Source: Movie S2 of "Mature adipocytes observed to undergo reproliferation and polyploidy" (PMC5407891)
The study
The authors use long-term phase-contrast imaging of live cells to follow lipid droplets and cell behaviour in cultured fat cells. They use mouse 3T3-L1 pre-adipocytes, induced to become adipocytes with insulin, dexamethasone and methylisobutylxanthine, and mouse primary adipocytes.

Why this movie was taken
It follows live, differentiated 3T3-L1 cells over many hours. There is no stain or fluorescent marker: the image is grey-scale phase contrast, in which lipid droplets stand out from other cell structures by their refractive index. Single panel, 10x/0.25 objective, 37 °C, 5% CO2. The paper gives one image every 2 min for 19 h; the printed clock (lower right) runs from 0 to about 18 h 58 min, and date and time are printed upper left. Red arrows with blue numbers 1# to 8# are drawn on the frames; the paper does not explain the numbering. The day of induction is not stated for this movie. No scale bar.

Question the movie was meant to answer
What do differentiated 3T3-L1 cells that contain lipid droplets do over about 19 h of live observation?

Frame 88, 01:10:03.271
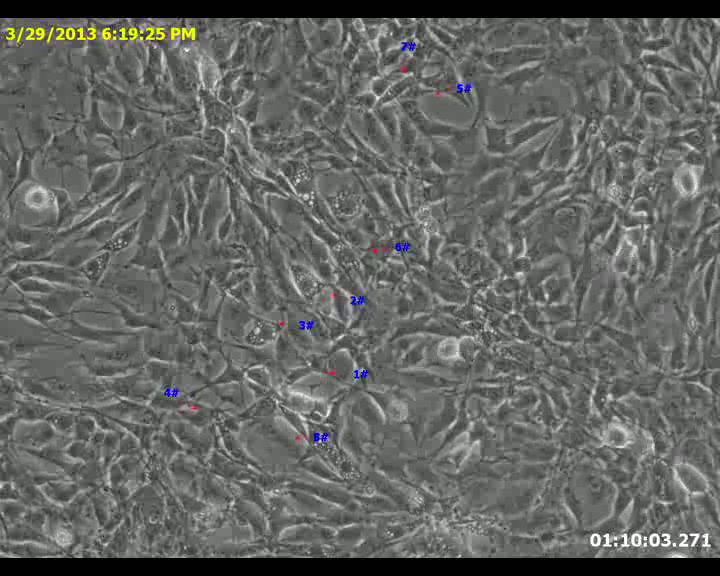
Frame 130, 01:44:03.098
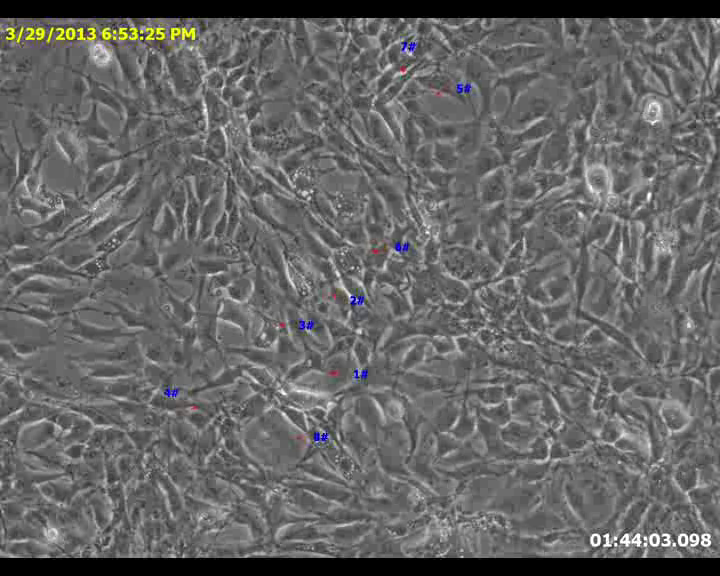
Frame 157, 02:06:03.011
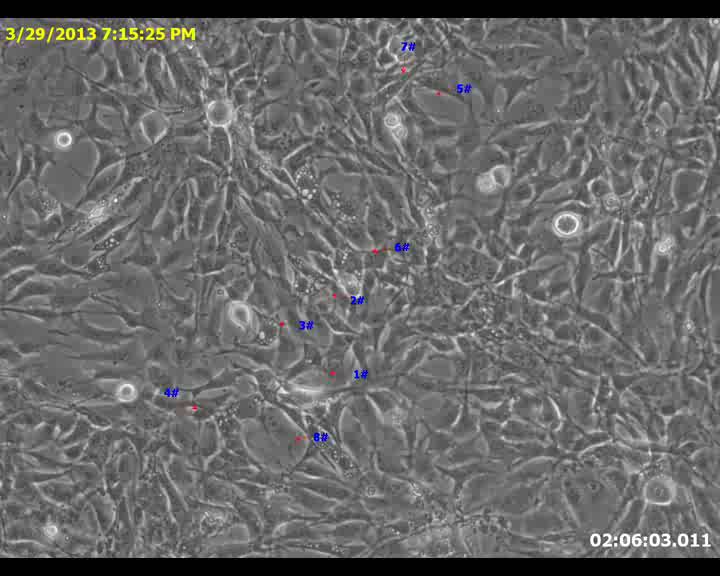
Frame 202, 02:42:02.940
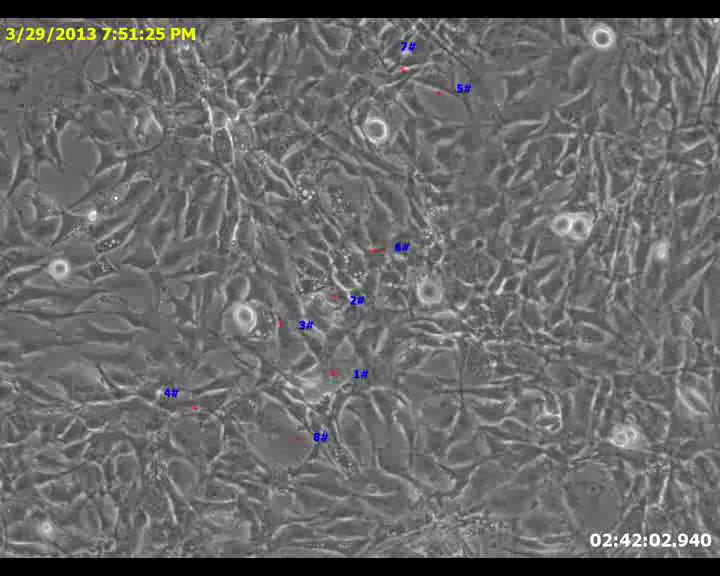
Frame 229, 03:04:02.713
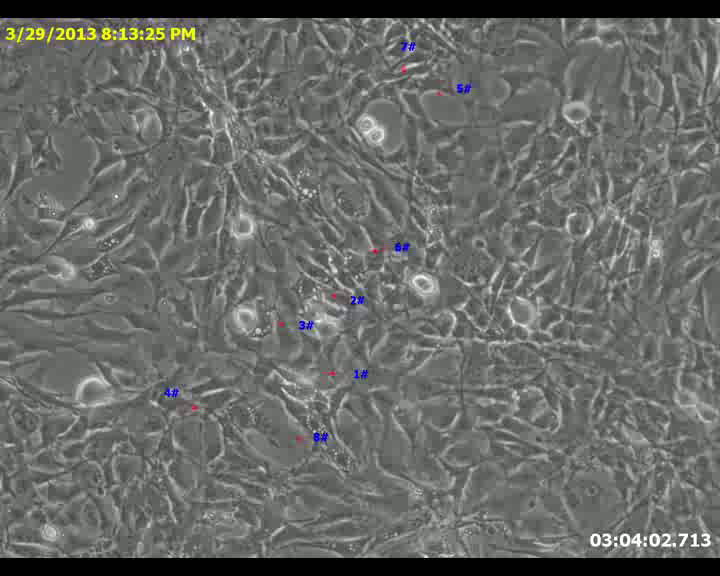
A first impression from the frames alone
Visible droplets fade within hours in regions where lipid cells divided, while the apparently undivided 8# cells keep crisp clusters in the same frames. Seen: left of 3#, droplets are clear soon after division (05:16, 05:58) but hard to find by about 07:42. Around 1# and 2# the early clusters also become inconspicuous after the divisions. In the same close-ups from 06:54 to about 09:56, the clusters by 8# stay sharp. That within-frame comparison makes uniform loss of focus an incomplete explanation for this period. Inference: mitosis may be followed by dilution, dispersal, lipolysis or partial dedifferentiation, so dividing cells could lose visible fat while non-dividing cells keep it. Daughters may also have moved, thinned or lain at a different height.

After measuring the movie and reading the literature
Fat droplets also fade in undivided cells
The one daughter cell that could be followed lost its visible fat droplets about three to four hours after division, but three of six scored undivided clusters also faded while the picture lost contrast, so the movie does not show that division causes the loss.

The claim is that fat-bearing cells lose their droplets after dividing while undivided cells keep them. It needs lineages tracked to the end, undivided controls and a focus control. Only the second could be done properly: one daughter was followed late, and the movie has no focus series. The claim therefore rests on one case.

That case is the 3# cell. It rounds at about frames 316-340 with droplets inside, and both daughters flatten carrying droplets. In the lower daughter they remain visible to about frame 568 and are not found at 592-640. Its contrast-normalised score is 71 before mitosis, 47-52 in the first 1.5 hours after it, and 11 at frame 640. A later reading of 32 comes from a guessed position. The upper daughter showed no fall while it could be scored. Daughters of 1# and 2# still carried droplets an hour after division, and the 2# scores did not fall.

The 8# clusters stay sharp for about ten hours without rounding in the sampled frames, as the reader said. The upper one then fades from 49 at frame 781 to 4 at frame 1189.

Of six undivided clusters scored, three faded. A ring-shaped cell falls from 94 to 24 by frame 379 and is left with two or three droplets by eye, although its score rebounds to 34-45 within background. It was sampled every 12 minutes to frame 691 and never rounds, whereas the 1# mitosis lasted about half an hour. A cell at the left edge falls from 52 to 12. Its neighbour falls from 54 to 14 by frame 301, when its position becomes uncertain. The other three, both 8# clusters and a cell near (310,194), kept clear droplets to about frame 691 or later. The fading daughter thus lies within the range of undivided cells, which meets the reader's own refutation test for three of six, but not for all.

The picture also loses a third of its contrast, and the threefold fall in bright blobs vanishes when the threshold is scaled to it. Because sharp and vanished clusters coexist in one frame, optics alone is an incomplete account; but lipid use, shrinkage and cell height were not tested. Blob scores are weak for small clusters, some not exceeding background.

The source paper, the only paper opened, reports that such cells divide and not what becomes of their droplets. I read the contrast between dividing and undivided cells as a product of choosing 8#, one of the slower-fading clusters, as the control. With one daughter, a modest effect of division cannot be excluded.

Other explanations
(1) Division-linked loss (dilution, lipolysis, dedifferentiation), about 15%. For: 3# lower daughter, 1 of 1, loses droplets about 3-4 h after mitosis while 8# and (310,194) keep them. Against: 3 of 6 undivided clusters fade as well; 2# scores do not fall after division (55, 92, 75); 3# lower holds 47-52 in the first 1.5 h.
(2) Optical only (focus, height, compression, overgrowth), about 20%. For: contrast falls by a third; macroblocks erase small detail; labels contaminate 8#; no z-stack. Against: within single frames some clusters are sharp and others gone.
(3) Lost identity: contributes for 1#, 2# and 3# after f640; does not explain the ring cell, followed to f691 by eye.
(4) Halving at cytokinesis: expected, but is one step at mitosis; the 3# fade comes hours later.

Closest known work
Nearest paper opened: PMC5407891 (source). Same: lipid-bearing 3T3-L1 cells divide. Left over: what happens to droplets afterwards, for which this movie gives one daughter and no supported claim. Not opened, search entries only: PMC12095275 (human mature adipocyte dedifferentiation with liposecretion and a proliferating outcome; lipid loss and proliferation linked, but primary cells), PMC11550672 (dedifferentiation review), PMC10731851 (hypertonic dedifferentiation of 3T3-L1 adipocytes). Six title-and-abstract searches showed no per-lineage droplet loss after adipocyte mitosis; this is a weak negative.

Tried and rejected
Fixed-threshold blob count for the whole field: falls threefold but tracks contrast, and most blobs are not droplets. Single-cell blob counts alone: near the background 95th percentile for several cells. Following 1#, 2# and 3# daughters to the end: identity lost. The round pair near 8# as an 8# division: rejected, both clusters remain. Left lower cell after f301 and 6# to division: not followed. A statistical comparison of rates: not possible with one divided daughter.

